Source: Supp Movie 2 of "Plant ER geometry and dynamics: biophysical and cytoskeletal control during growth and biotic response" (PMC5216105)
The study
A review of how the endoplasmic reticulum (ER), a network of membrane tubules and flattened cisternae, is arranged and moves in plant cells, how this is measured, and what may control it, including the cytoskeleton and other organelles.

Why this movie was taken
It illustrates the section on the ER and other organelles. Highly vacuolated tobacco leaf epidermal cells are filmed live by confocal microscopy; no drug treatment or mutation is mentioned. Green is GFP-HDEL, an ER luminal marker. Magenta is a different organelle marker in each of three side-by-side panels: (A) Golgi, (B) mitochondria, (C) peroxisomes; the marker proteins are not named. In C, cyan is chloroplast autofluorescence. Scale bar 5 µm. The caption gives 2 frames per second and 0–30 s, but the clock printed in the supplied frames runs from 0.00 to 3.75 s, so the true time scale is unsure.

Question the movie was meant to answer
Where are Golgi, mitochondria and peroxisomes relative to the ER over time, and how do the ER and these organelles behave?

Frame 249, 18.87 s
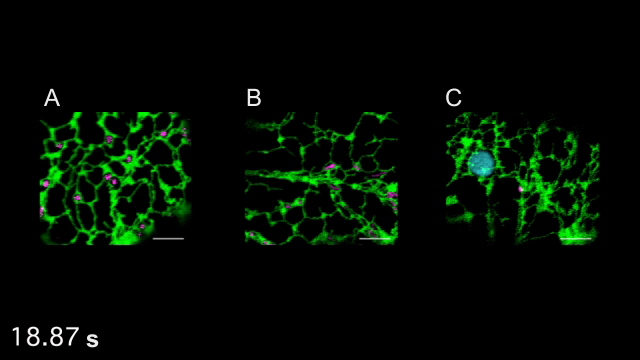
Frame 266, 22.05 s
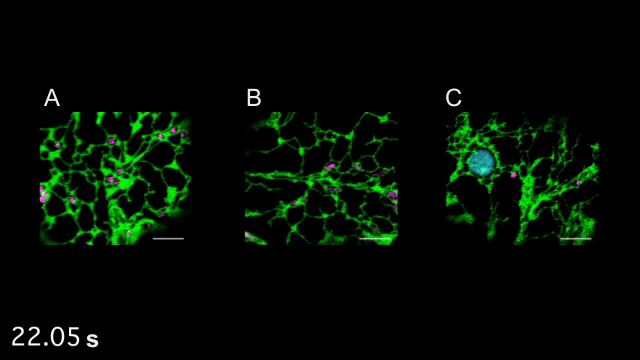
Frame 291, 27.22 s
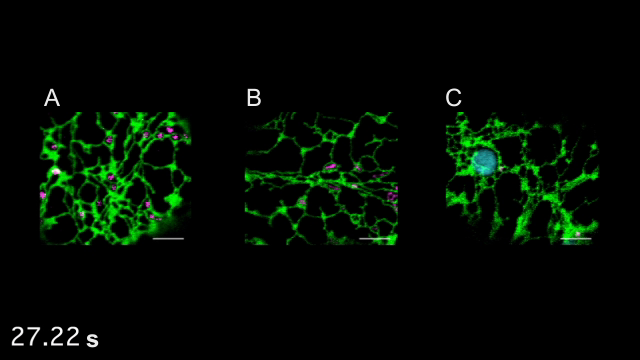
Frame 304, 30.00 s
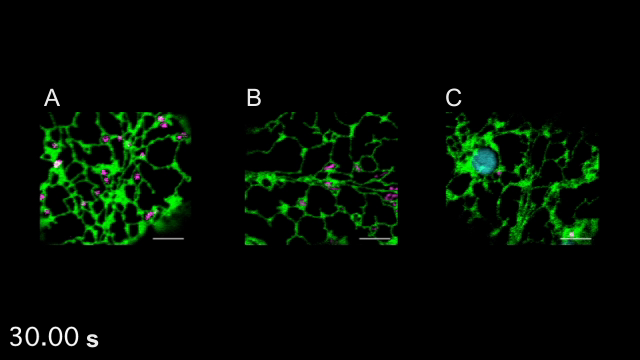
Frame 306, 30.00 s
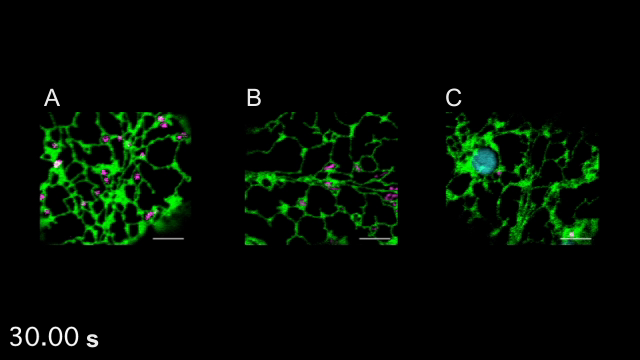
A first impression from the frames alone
A peroxisome leaves its ER strand along a sparsely occupied route, and a thick ER strand then forms along that route. At 22.05 s the peroxisome sits on the thick strand. At 22.85 s a peroxisome lies about 7 µm away, where only thin tubules are present. By 24.83 s an ER strand links the hub to that lower flank, and it is thicker by 26.82 s. At 20-22 s the order was the opposite, with the ER in place before a peroxisome used it. Plant ER tubules can be drawn out by moving organelles or by their own motors, so the peroxisome may have pulled or seeded a tubule that others then reinforced. Alternatively, both used one unlabelled actin bundle at different times. One movie showing both orders suggests that neither ER nor peroxisome always leads.

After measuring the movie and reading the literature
Peroxisome and ER share a changing cytoplasmic lane
In one event in one tobacco leaf cell, a peroxisome turned off a thick ER strand and crossed a thinly filled zone that then refilled with ER, but ER had filled that zone seconds earlier, some ER signal was on the lower route before it arrived and the upper route never filled, so the movie does not show that the peroxisome laid the strand.

Two tests the claim needs cannot be run: whether a tubule was attached to the peroxisome (2 fps is too slow) and whether an actin bundle set the route (not labelled). This is one event in one cell, in a 61-frame sequence that the file loops.

The run is real. A peroxisome moves along the right-hand ER strand, turns off, and covers about 7.3 µm in one second before it dims and is lost. Its halfway position makes one body likely. Over the following seconds a strand between the ER hub and the lower flank thickens. On the lower leg of the run ER signal rises from 18 to 102, in the top 1% of similarly dim random corridors, and also of 400 corridors in the same place and time, whose median rose by 44. That corridor was chosen because it filled.

The peroxisome did not demonstrably lay the strand. Only 1 of the 2 legs filled: the exit leg, where a tubule pulled from the old strand should lie, stayed at baseline (20 to 23), and the strand there lies 2.5-3 µm to one side. Signal was on 55% of the lower leg before arrival and 75% when the peroxisome was at its top; noise gives 0.2%. In fairness, that leg was only 10% covered at d42, and its main rise begins in the same half second as the transit. The zone had been full before: mean ER signal 71-76 at d34-36, 25 at d42, 71 at d54, 44 at d60.

Refilling does not need a detected peroxisome. Of 15 refill episodes in this panel, 10 had none nearby. The other 5 exceed a 19% base rate, but boxes are not independent, so a link is neither shown nor excluded. ER rose after 6 of 11 fast peroxisome steps and 7 of 11 fast Golgi steps, with small positive, uncertain gains.

My explanation is a shifting lane that both organelles use (0.65); its actin basis is inferred. Focus change is a serious rival (0.15), because ER signal in the zone tracks the lower chloroplast's brightness (r=0.53). ER carrying the peroxisome is 0.1, and pulling by it 0.07.

The source paper shows this cell only as a still for close association (Fig 4c) and leaves the three driver models as a schematic (Fig 3). Barton 2013 already describes peroxisomes following ER tubules and joining fast ER strands. What remains is one measured tobacco example. The reader's broader point, that neither organelle always leads, is plausible but untested here.

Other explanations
1. Change of focus, or a deeper stream moving into the section, as the main cause: about 0.15, raised after testing. For: the box signal correlates with blue signal from the lower chloroplast (r=0.53 over all frames, 0.62 over d36-60), and the peroxisome dims as it is lost. Against: the correlation also fits a stream that carries the chloroplast; blue stays at 5-8 through d47 while lower-leg ER already rises at d45; the strand changes shape and connections. Serial correlation makes r weak evidence. No z-stack to test it.
2. ER streaming carries the peroxisome: about 0.1. For: signal on the lower leg before arrival; Barton 2013 describes peroxisomes drawn into moving ER strands. Against: at 2 fps no ER movement matched to the peroxisome could be shown.
3. Peroxisome pulls or seeds the tubule: about 0.07. For: timing, top-1% rise on the lower leg, and the first fast crossing came just after the trough. Against: signal ahead of it at d43-d45; no fill on the exit leg where a tubule drawn from the old strand should lie.
4. Separate question, about 0.1: two different peroxisomes at d44 and d46. The d45 position favours one. The body at the flank from d50 has no continuous track and cannot be identified with it.

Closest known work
PMC3721060 (Barton 2013, opened) is nearest: peroxisomes in Arabidopsis follow ER tubules that extend and retract, follow newly joined polygons, and are drawn into fast ER strands at 4 +/- 1.5 µm/s. Same: co-movement and transfer between ER structures. Different: species and no report of a thick strand appearing after a transit. What is left as new is only this one tobacco example, with its timing and path mismatch measured.
PMC5216105 (source, opened): gives the three models, no analysis of the event.
PMC13680970 (Gu, opened as passages): boosting ER motors enhances Golgi and peroxisome movement; organelles can move independently yet are coordinated. Perturbation, not single-event order.
PMC8990311 (Mathur 2022, opened as passages): ER mediates other organelles' behaviour.
PMC4033215 (Griffing 2014, opened as passages): myosin XI and ER remodelling; cites Golgi trapping that remodels ER.
Search results only, not opened: PMC4809892, PMC5853478.

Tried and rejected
First frame sheet cropped too high and cut off the flank; redone. Loops as repeats: rejected. Threshold connectivity strand-to-flank gave bottlenecks of 12-44 at d42-d45; not claimed as a continuous tubule along the path. First noise estimate included ER and was discarded; redone in true voids. Distance from peroxisome to nearest ER not used, because green minus blue is suppressed under magenta. ESM 1: a rise of at least 84 grey levels in 0.7% of dim corridors; display scale is uncalibrated, so only a rough comparison. Mitochondrial panel: only 2 usable fast steps, both with less ER afterwards. Fast steps come from few tracks and are not independent.

